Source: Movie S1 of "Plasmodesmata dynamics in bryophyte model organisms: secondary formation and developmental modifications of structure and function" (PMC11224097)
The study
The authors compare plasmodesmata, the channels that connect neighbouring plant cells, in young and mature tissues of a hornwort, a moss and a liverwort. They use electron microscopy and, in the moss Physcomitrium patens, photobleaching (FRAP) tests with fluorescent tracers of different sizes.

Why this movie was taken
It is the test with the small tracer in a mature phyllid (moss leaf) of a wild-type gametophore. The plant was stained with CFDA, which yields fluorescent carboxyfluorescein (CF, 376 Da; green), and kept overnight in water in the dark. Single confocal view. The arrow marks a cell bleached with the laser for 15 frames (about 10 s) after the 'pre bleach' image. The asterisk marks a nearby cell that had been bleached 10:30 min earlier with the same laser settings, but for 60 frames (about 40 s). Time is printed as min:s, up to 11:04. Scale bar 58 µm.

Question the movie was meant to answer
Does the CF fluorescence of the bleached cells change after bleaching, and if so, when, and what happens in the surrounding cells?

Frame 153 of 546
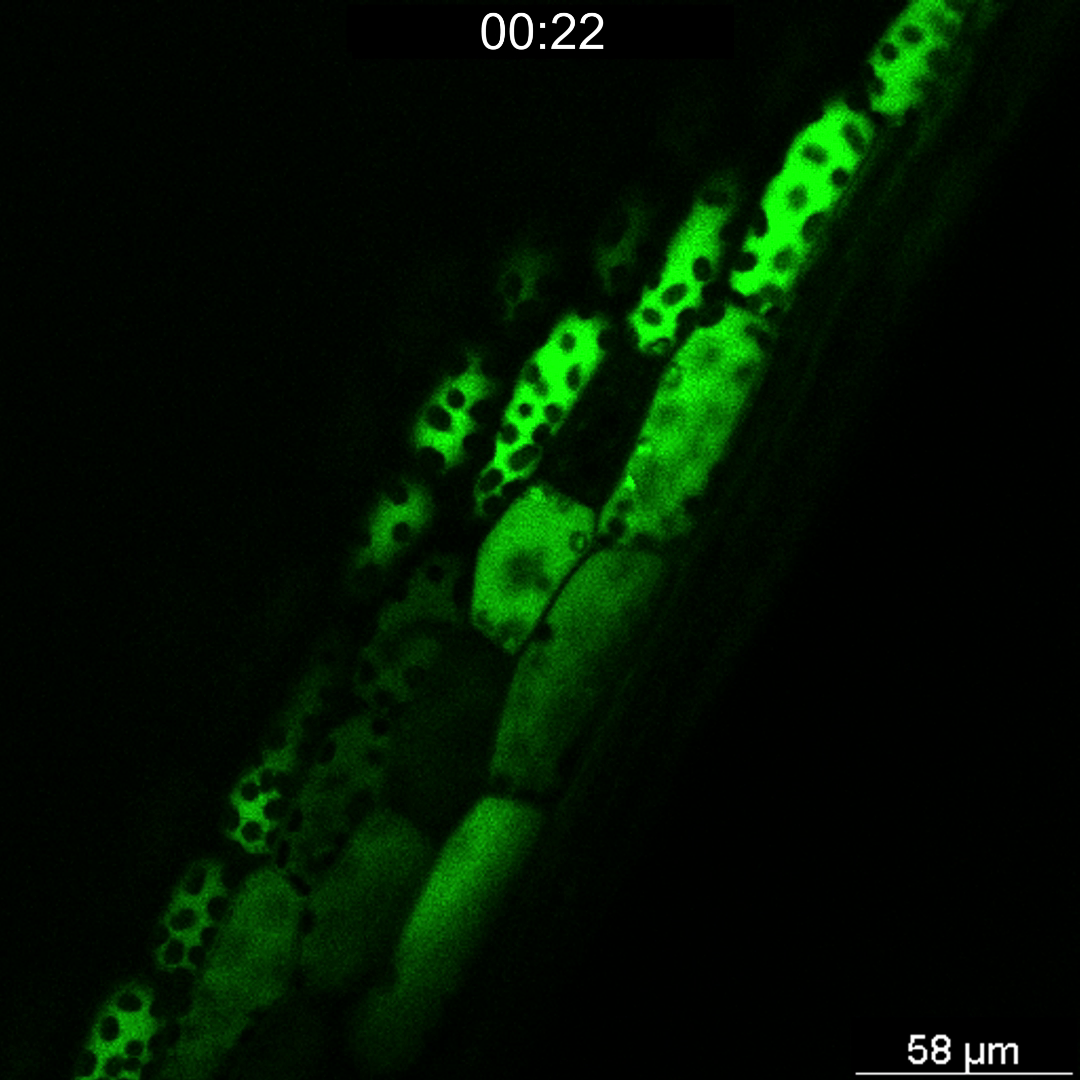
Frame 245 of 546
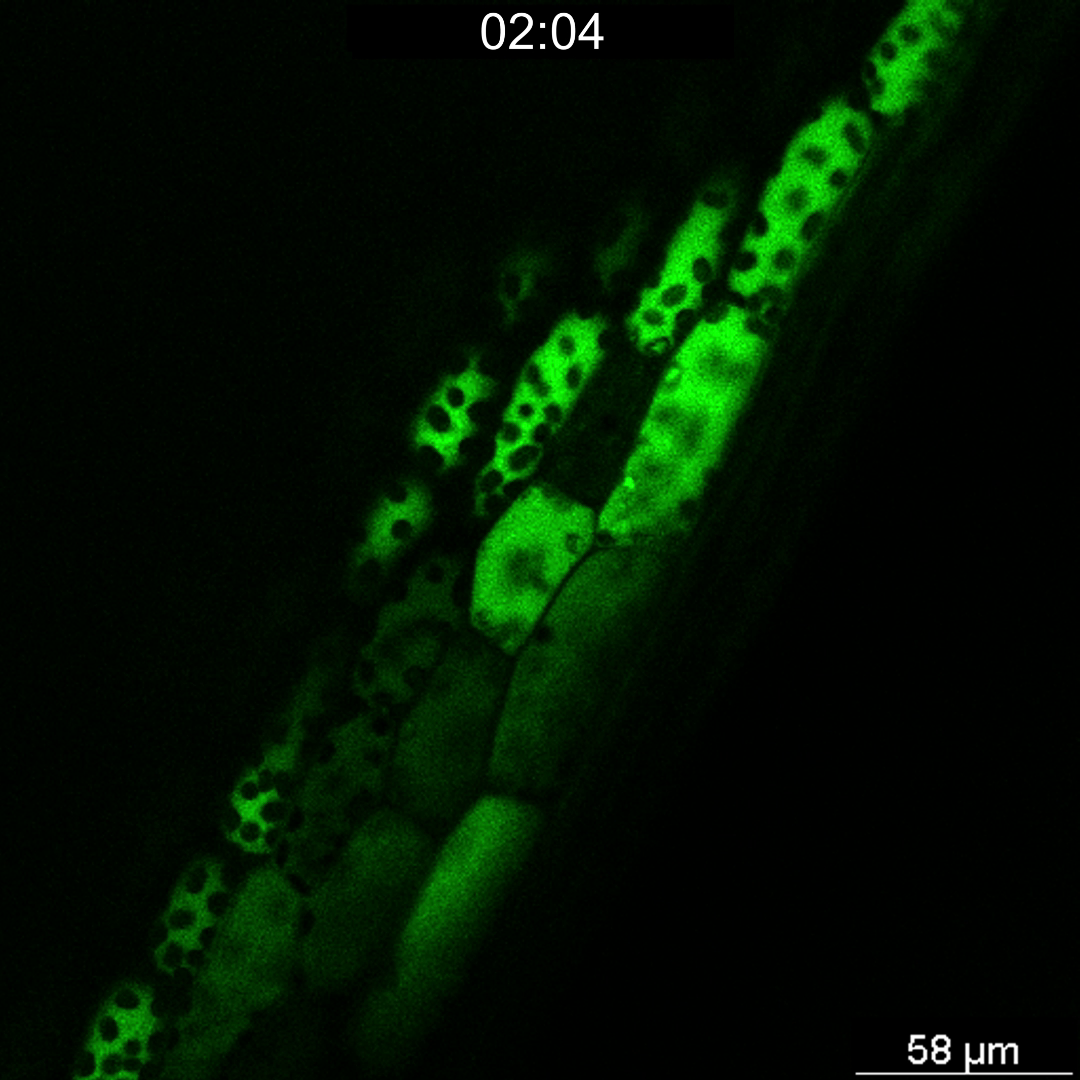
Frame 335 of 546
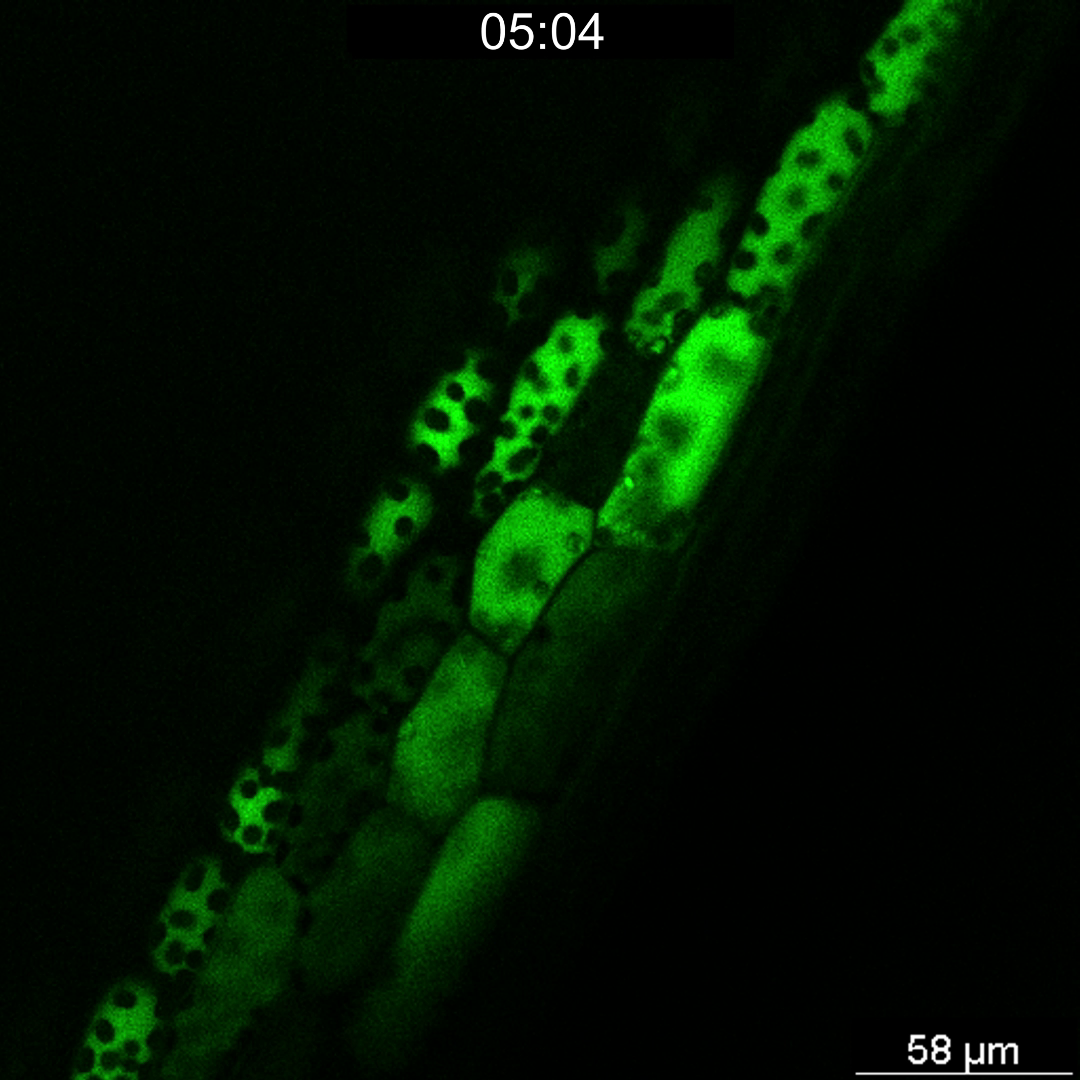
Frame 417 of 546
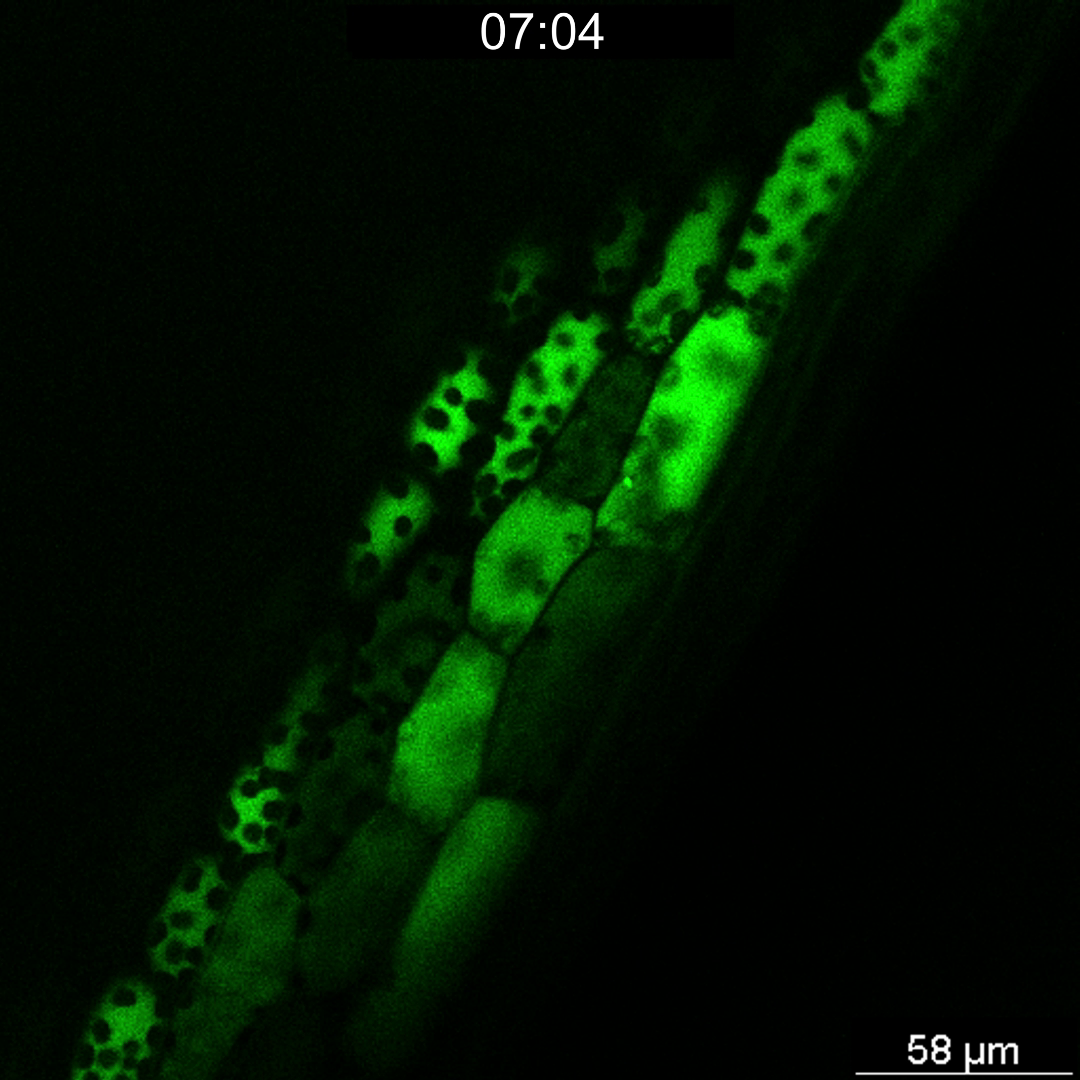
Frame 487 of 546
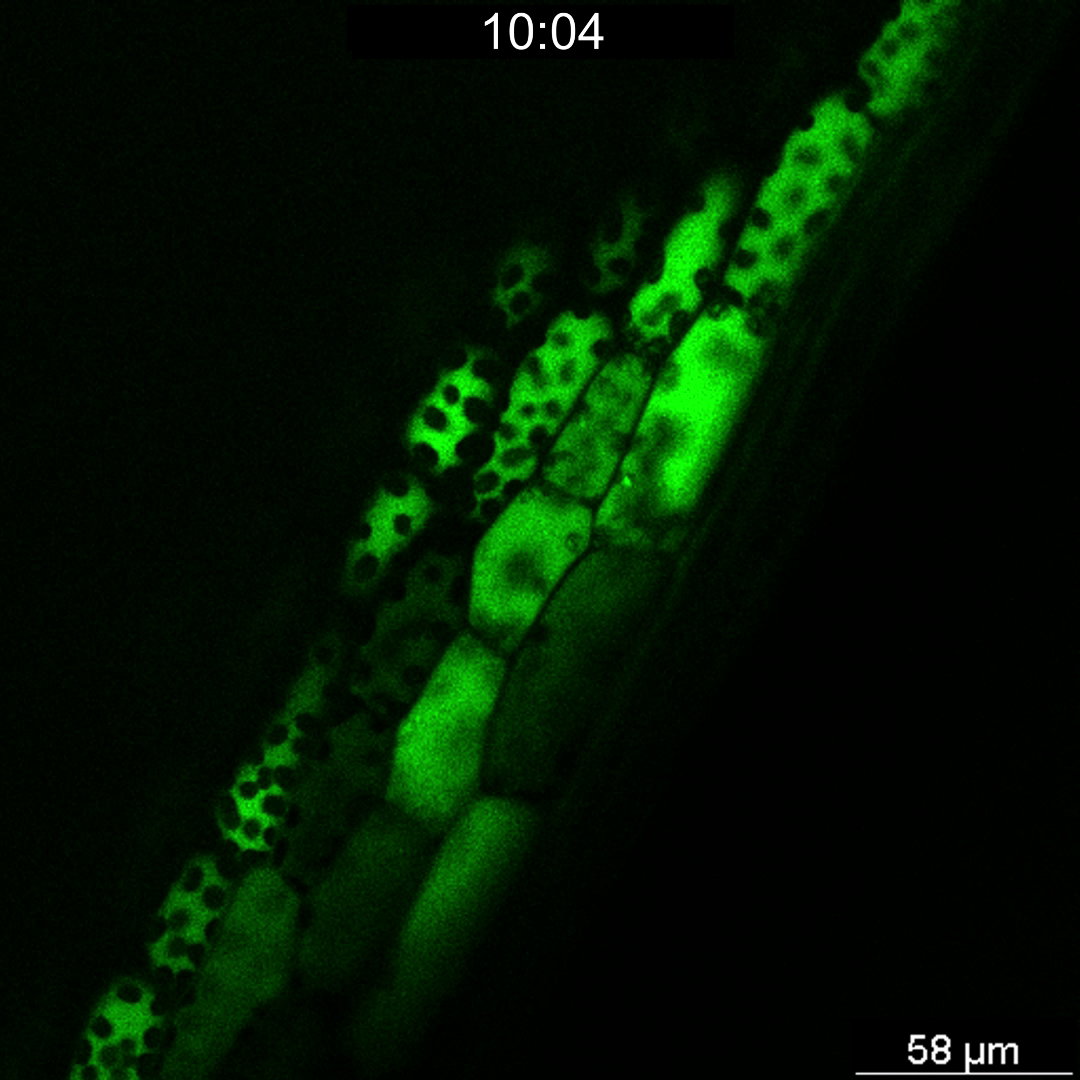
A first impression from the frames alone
Laser dose may set the delay rather than the refill speed. Seen with the given timings: after about 10 s of laser the arrowed cell begins to fill between 06:04 and 07:04. After about 40 s the asterisked cell begins between 01:04 and 02:04, roughly 11.5-12.5 min after its own bleach. Once started, both gain most of their signal within about 4-6 min. Inference: a fourfold dose gave roughly a twofold delay with a similar opening phase, as a timed repair or reopening process would, rather than permanently reduced conductance. Two cells cannot establish a dose law.

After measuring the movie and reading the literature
Refill delay after laser: two cells only
Two laser-bleached moss leaf cells each stayed dark for minutes and then refilled with dye quite suddenly; the one cell given four times the exposure waited about twice as long and refilled somewhat more slowly, and the authors already note that laser settings tend to affect the wait.

What cannot be settled comes first. The claim that laser dose sets the delay rather than the speed rests on one cell per dose. It needs replicate cells, a fixed bleach zoom, a single bleach per leaf and a sham exposure; none is in the files. The available comparison of speed went against the strict form.

The timings themselves hold in 2 of 2 fully bleached cells. The film is 17 still images, so onsets are known to the minute. The arrowed cell, bleached for about 10 s, falls from 131 to 9, creeps to 20 and stays level until 364 s, then climbs steeply; extrapolated onset is 372-387 s. The asterisk cell, bleached for about 40 s some 630 s earlier, is flat for the 64 s we can see and starts at about 77 s, roughly 707 s after its own exposure. The delay ratio is about 1.9, or 1.64-2.07 from sampling. Drift, target saturation and imaging bleaching do not explain this.

The higher-dose cell then refills 1.3 times more slowly in raw units, 1.6 times relative to its final rise, and 1.35 times relative to the shared middle cell. These factors are smaller than the delay ratio, but cannot be assigned to dose.

Several results cut against a simple story. The middle cell, partly hit by the second bleach, recovered within a minute with no lag. The asterisk began filling 77 s after that second bleach, so its delay is not independent. It ends at or above its visible neighbours, which passive exchange with them does not predict. The evidence for transfer is one event: when the arrowed cell opens, the middle cell dips 12 units and the asterisk's gain drops; but that gain was already slowing, and the middle cell later regains its level.

The central idea is already the authors'. Table S6 says settings tended to influence the lag, citing the green curve of Fig 3d, which is this arrowed cell. A lag is visible in 1 of the 3 CFDA cells plotted there; the two without one were less deeply bleached, at unstated settings, and differ severalfold in rate by eye. Movie S2, with other dye and tissue, shows no lag. Their legend calls the asterisk's refill immediate; the pixels show at least 64 s without change.

What is left as new is small: the asterisk's timing and a lag-versus-rate comparison in two cells. No laser-dose series was found in ten searches of open abstracts. Whether plasmodesmata closed, and why, is untested.

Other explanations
1. Cell-to-cell variation in lag unrelated to dose (25%). For: one cell per dose, different neighbours, unstated bleach zoom. Against: the authors' trend statement.
2. The second bleach triggered or altered the asterisk's onset (15%). For: it starts about 77 s after that exposure, which cut the cell between them by 34%. Against: no mechanism shown; one coincidence. If true, the 707 s lag is not a dose effect.
3. Movement into another compartment (vacuole), change of cell shape or focal depth, or new dye made from retained CFDA (12%). For: the asterisk passes the mean of its visible neighbours by 244 s and ends about 80 units above it, and equals or exceeds the brightest, 143; neighbouring cells change texture and chloroplast position. Against: the middle cell's dip at the arrow onset.
4. Imaging bleaching hid early refill (below 5%). For: the change to 60 s spacing falls exactly at the asterisk's onset. Against: early loss up to about 0.5% per s, under 0.1 unit/s at a signal of 19, versus influx of 0.3 units/s; the arrow onset lies within constant 60 s spacing.
5. Whole-field focus shift or splice (below 5%): registration is steady across both onsets and a dim neighbour stays at 33-35.

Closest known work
PMC11224097 (opened; source, nearest): states the settings-lag trend in Table S6 and plots the arrowed cell. Left as new: timing of the asterisk cell and the comparison of lag with post-lag rate, in two cells.
PMC6994222 (opened, passages): discusses CF FRAP in Arabidopsis roots, citing Rutschow 2011, and fast wound or stress responses that complicate permeability measurement; no dose-set lag in the passages read.
PMC13197227 (opened, passages): callose remodelling and a fully sealed plasmodesmal state under ABA in P. patens; not laser-induced in the passages read.
PMC12057679 (opened, passages): ABA lowers plasmodesma density in P. patens; no FRAP lag in the passages returned.
PMC5488192 (abstract only): plasmodesmal closure in immunity; different trigger.
Ten searches of open titles and abstracts returned no laser-dose versus lag study; papers outside that collection were not searched.

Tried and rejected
Imaging bleaching as the mask: about threefold too small. Drift, target saturation, codec change within held frames: not relevant. A front crossing the target cells: none seen, profiles rise together. Lag in Movie S2: none; target 6.3, 7.6, 8.6, 9.6, 11.5 at 0, 1, 23, 83 and 183 s. Single exponential for the asterisk: poor, residual 2.1 against 0.34, so time constants were not compared. Donor-normalised conductance: not constant in either cell, and meaningless for the asterisk once it reaches the donor's level (turns negative). The mean-of-neighbours donor gives negative values for the asterisk from the third step. Pre-bleach level and bleach depth of the asterisk: not available.

